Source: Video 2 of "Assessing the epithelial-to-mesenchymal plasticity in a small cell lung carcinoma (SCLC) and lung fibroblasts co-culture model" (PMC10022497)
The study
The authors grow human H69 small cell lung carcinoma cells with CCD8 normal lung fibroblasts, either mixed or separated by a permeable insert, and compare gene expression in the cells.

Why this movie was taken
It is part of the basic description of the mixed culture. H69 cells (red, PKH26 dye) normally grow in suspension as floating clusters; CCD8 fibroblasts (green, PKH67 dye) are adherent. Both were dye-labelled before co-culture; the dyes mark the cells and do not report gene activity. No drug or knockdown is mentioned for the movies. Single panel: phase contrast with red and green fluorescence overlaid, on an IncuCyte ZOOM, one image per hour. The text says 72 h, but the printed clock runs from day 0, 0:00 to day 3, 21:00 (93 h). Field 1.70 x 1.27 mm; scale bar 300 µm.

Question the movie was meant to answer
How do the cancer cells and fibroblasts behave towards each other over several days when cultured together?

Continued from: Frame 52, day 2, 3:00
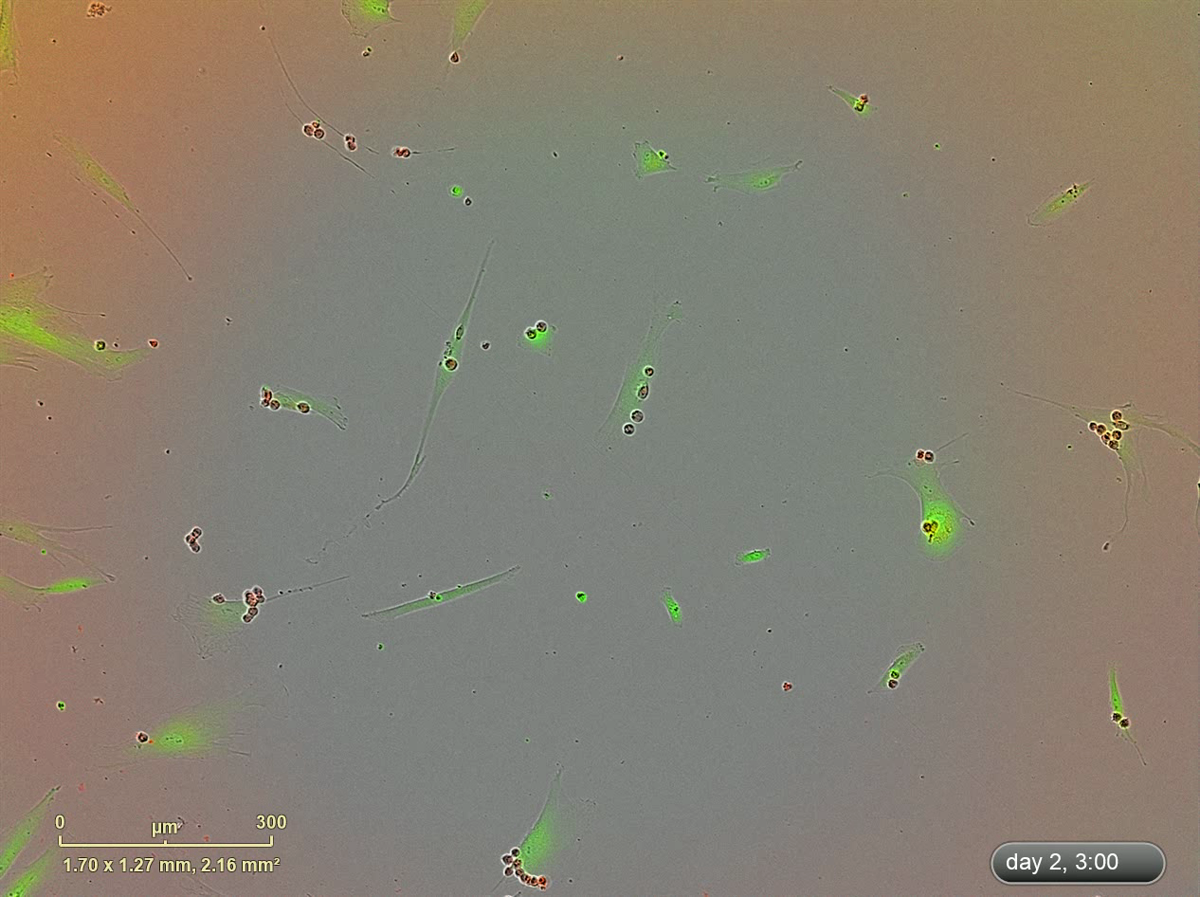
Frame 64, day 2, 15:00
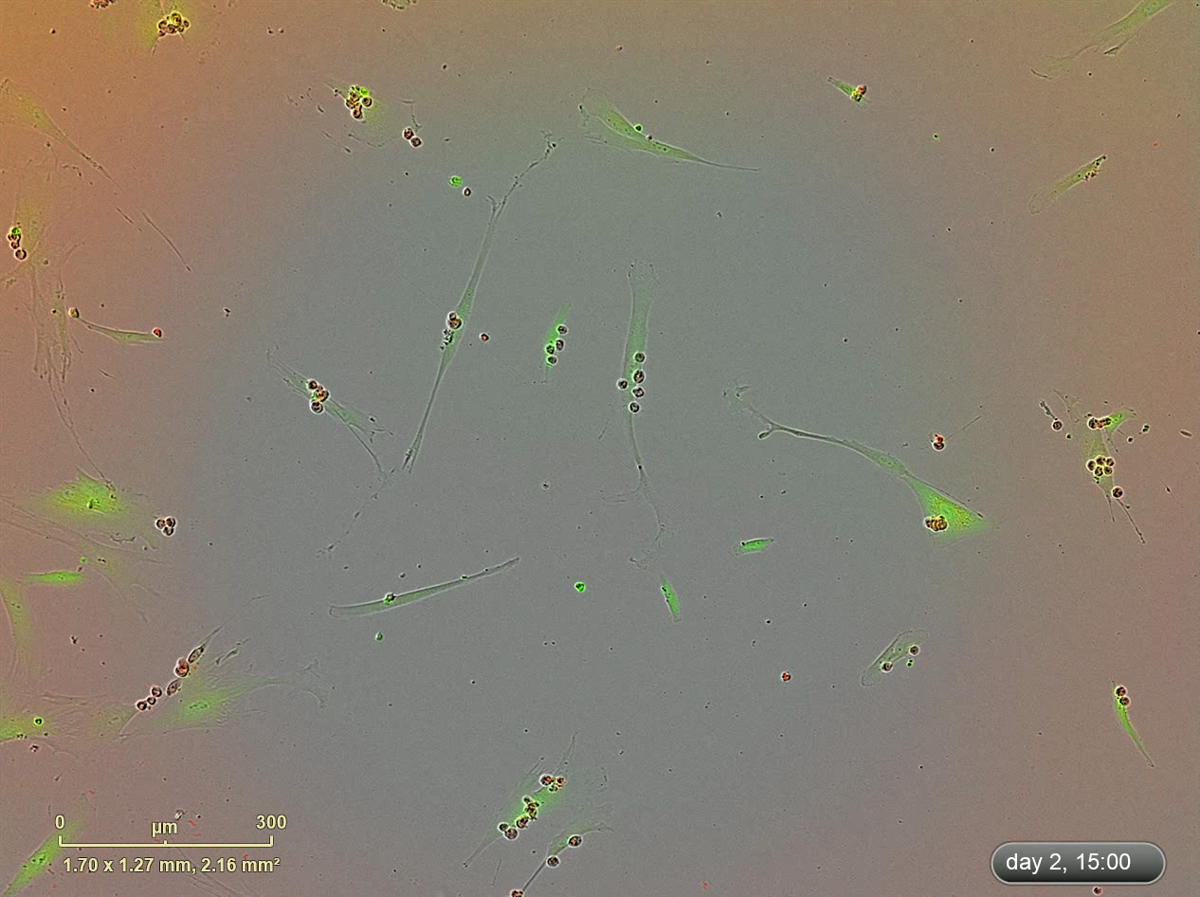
The tumour cells are probably dividing while attached to their hosts. On the central fibroblast four H69 cells became five by 6:00, and on the small fibroblast to its left two became three by 8:00, then four. No neighbour was seen approaching either group, so staggered division is likely, though hidden cells remain possible. Carriage therefore seems compatible with proliferation.

The loss of cargo on retraction fibres that I proposed now looks reversible. The stranded upper-left H69 cells mostly drew together into a clump by 9:00, through fibre recoil or their own adhesion; another fibroblast crawled down and had moved under them by about 13:00. Abandoned tumour cells can thus pass from host to host, with the fibroblast doing the travelling.

At right, the slender fibroblast that had carried the H69 pair, still joined to its bright double-labelled neighbour, stretched more than 200 µm away; the pair stayed nearly still on a thin strand, repeating the stranding. At lower left, H69 cells strung beside their host have tapered along a strand, another sign that anchorage pulls them out of round. The two upper-centre fibroblasts have touched again and aligned, so their separation was temporary.

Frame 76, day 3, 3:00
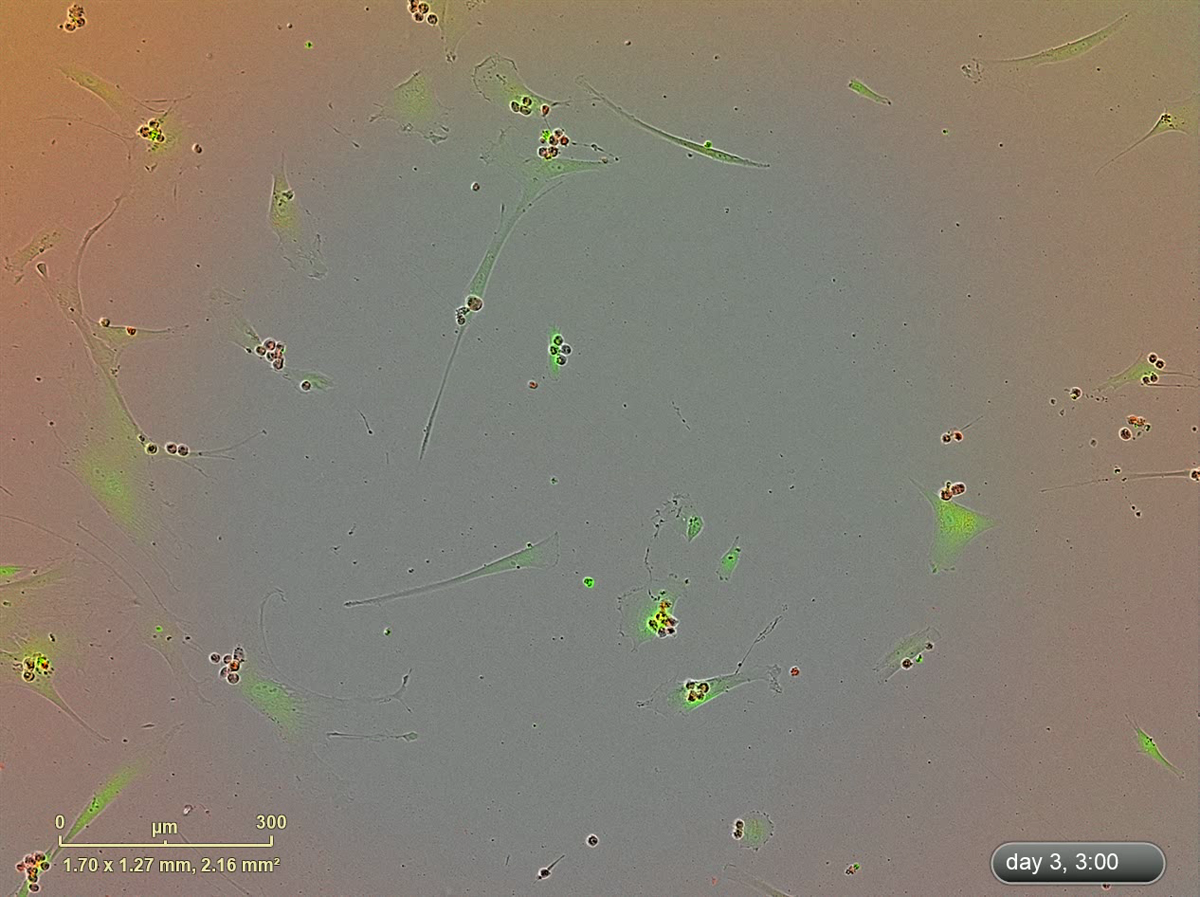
The fibroblasts are now redistributing tumour cells over long distances, because loaded hosts are travelling as well as reshaping. The central fibroblast contracted between 19:00 and 21:00, gathering its row of H69 cells into a clump, and carried them roughly 450 µm in about eight hours. Coming the other way, the bottom host carried its larger cluster up. The two came very close at 1:00 and apparently passed without merging their cargo, suggesting attachment to each host outlasts fibroblast contact.

A host also carried the upper-left cluster across to the upper-centre fibroblasts, where H69 cells now lie in two groups, possibly shared between hosts. At right, the rosette has broken into smaller groups as its fibroblasts dispersed. The long-unattached H69 group at left now lines up along a fibroblast process, probably captured.

The slender fibroblast that stranded the right-hand pair had pulled free of its bright neighbour by 19:00. The neighbour kept its own cargo, so prolonged contact between these two fibroblasts did not transfer tumour cells.

At lower left, one H69 cell on the travelling group stays drawn out as a spindle while those packed around it are rounder.

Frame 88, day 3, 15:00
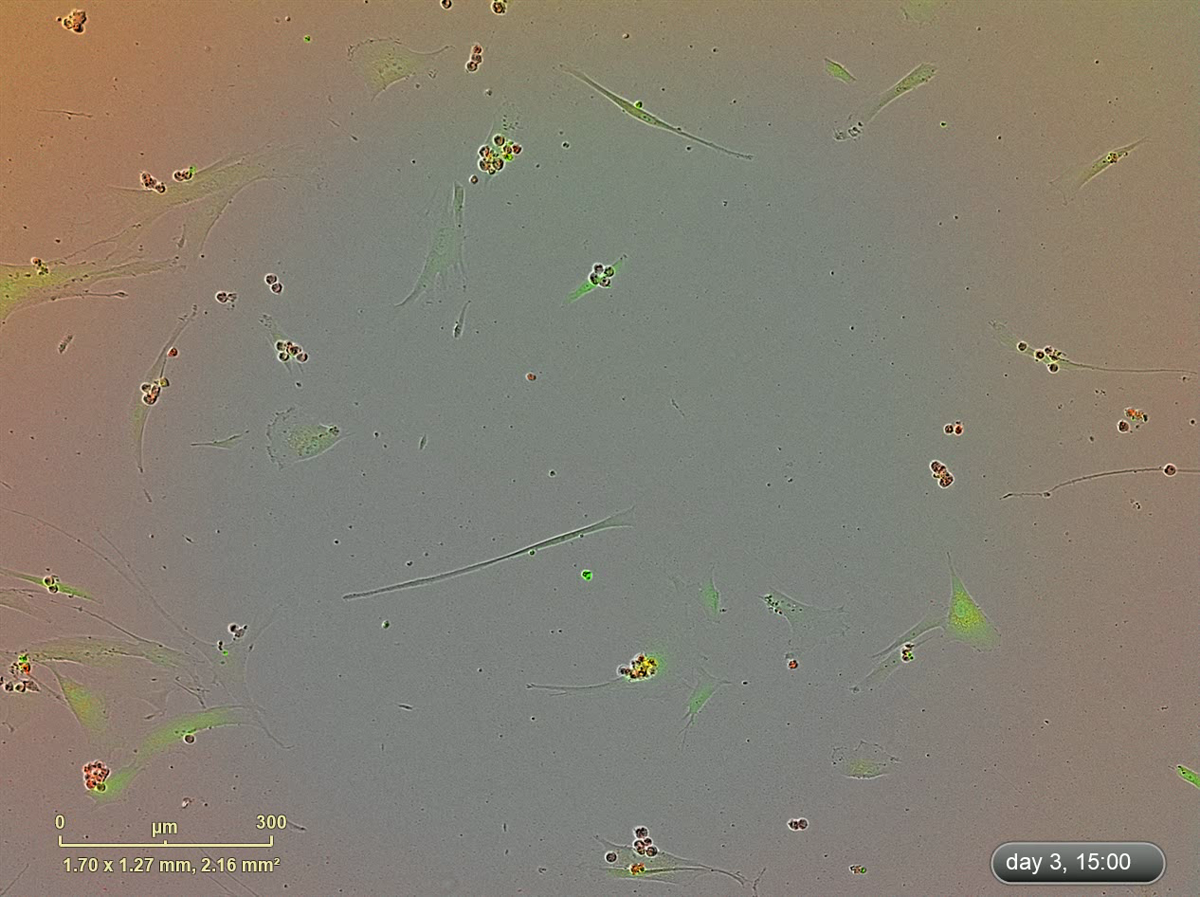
Tumour-cell attachment to fibroblasts is proving durable but reversible, and the fibroblasts are now both merging and shedding H69 groups. At right, the bright double-labelled fibroblast lengthened and crawled about 120 µm away between 5:00 and 10:00, while its four or so H69 cells stayed almost still. No strand is visible between them afterwards, so a failed cell–cell adhesion, or a fibre too fine to see, could explain the loss. My 3:00 idea of lasting attachment therefore needs limiting. The departed host still holds granular PKH26 around its nucleus with no tumour cell on it, so the fibroblast itself must have acquired dye, through engulfed membrane, transfer or free dye.

At upper centre the opposite happened. H69 cells on the long process moved about 200 µm up toward the group above and by 15:00 formed one cluster of roughly nine; fibroblast retraction probably brought them together, with H69 adhesion closing the gap. A fibroblast without cargo now lies below.

Other hosts keep hauling: the small central one moved about 120 µm with its four cells, and the lower-left host travelled about 400 µm by 11:00. That host left its spindle-shaped H69 cell behind at 7:00; the cell rounded up within the hour, so its shape depended on attachment, and another fibroblast now touches it.

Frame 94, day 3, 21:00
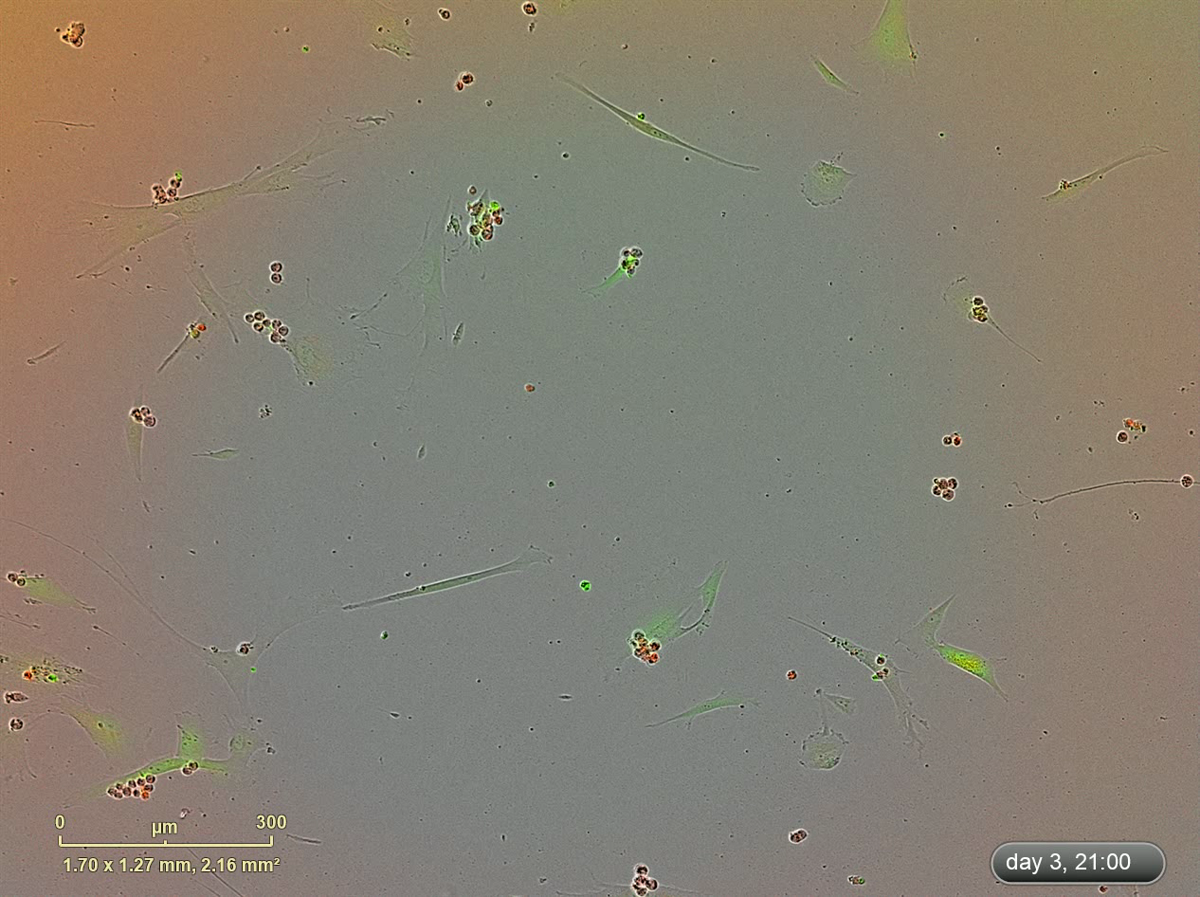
The fibroblasts end the movie still exchanging tumour cells, and one handover occurs directly between hosts. At lower right, two slender fibroblasts beside the bright one drew apart by 19:00, while a granular neighbour extended under the two or three H69 cells between them, which stayed close to their place and now lie on the new host. Release by one cell and adhesion to another fits this better than drift.

To the left, a small unattached H69 unit merged with a nearby loaded group by 19:00, and a cargo-free fibroblast crawled about 120 µm until it touched the enlarged cluster. The lower-left rosette opened into a row along its host, so H69 cohesion yields while attachment holds. The right-hand host pulled in its long tail and carried its cargo about 110 µm.

The four H69 cells abandoned at right barely travelled but packed into a compact square, showing cohesion without a visible host. Their former host still contains granular PKH26. After 93 h, most H69 cells are round; those drawn out earlier seem to have been stretched by their attachments, and none is seen spreading flat and crawling like a fibroblast.

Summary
Motile fibroblasts gather and carry H69 cells, which hold to fibroblasts and to each other. Most H69 cells stay round, but some are drawn into lens or spindle shapes while attached. At 0:00 most were single or in small groups, a few already touching fibroblasts. By 10:00 drifting groups had been captured and fibroblasts had crawled into others. A fibroblast rounded at 11:00 on day 0 and appeared as two bodies at 12:00; its daughters separated by day 1, 7:00, each with H69 cells. Through day 1, protrusion and contraction stretched tumour groups into rows and gathered them into clumps. By day 2, 3:00 a departing fibroblast had left H69 cells on thin trailing strands; another moved beneath them by about 13:00. Between day 2, 19:00 and day 3, 3:00 the central fibroblast hauled its group about 450 µm. On day 3 groups merged, were abandoned or changed hosts. Tumour groups grew, probably by division as well as merging. PKH67 dimmed by well over half in crawling fibroblasts but only about a fifth in a rounded body that never moved, so spreading and division probably matter more than bleaching.

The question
The movie answers the question partly. It clearly shows lasting but reversible association: H69 cells ride on fibroblasts, which transport, rearrange, shed and exchange them. The frames at day 0, 10:00 and day 1, 2:00 show capture and carriage, day 2, 3:00 shows stranding, and day 3, 21:00 shows larger groups both on hosts and without one. The companion movie, an independent experiment, also shows H69 cells in rows and clumps on fibroblasts. Most directed travel belongs to the fibroblasts, while unattached H69 cells drift or stay put. The movie does not establish chemotaxis, because drift and chance encounters explain many contacts. It also cannot show whether contact changes gene expression, epithelial–mesenchymal state or growth; the elongated H69 cells are not evidence of transition, since one rounded up within an hour of being left behind. There are no single-culture controls.

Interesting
1. Fibroblast trails may work as temporary tumour-cell depots. H69 cells stayed on thin strands after their host left and were later picked up. I am confident of the stranding, less so of the mechanism. A fibroblast membrane reporter, with integrin or cadherin blockade, would test it.

2. Fibroblasts may take up tumour membrane. One carried granular PKH26 from the first hours and kept it after leaving its H69 cells on day 3, so overlying tumour cells cannot explain it. Confidence is high that the fibroblast acquired dye, low for the route: PKH26 also forms particles that cells can internalise [PMC12087298]. Genetically encoded labels, confocal sections and a dye-conditioned medium control would separate these.

3. Attachment may affect H69 proliferation. Attached groups went from four to five and two to four cells by day 2 without a visible arrival, but a free pair also became three by day 1, 19:00. Division is likely; a host effect is a guess. Nuclear reporters and lineage tracking of attached and free cells would test it.

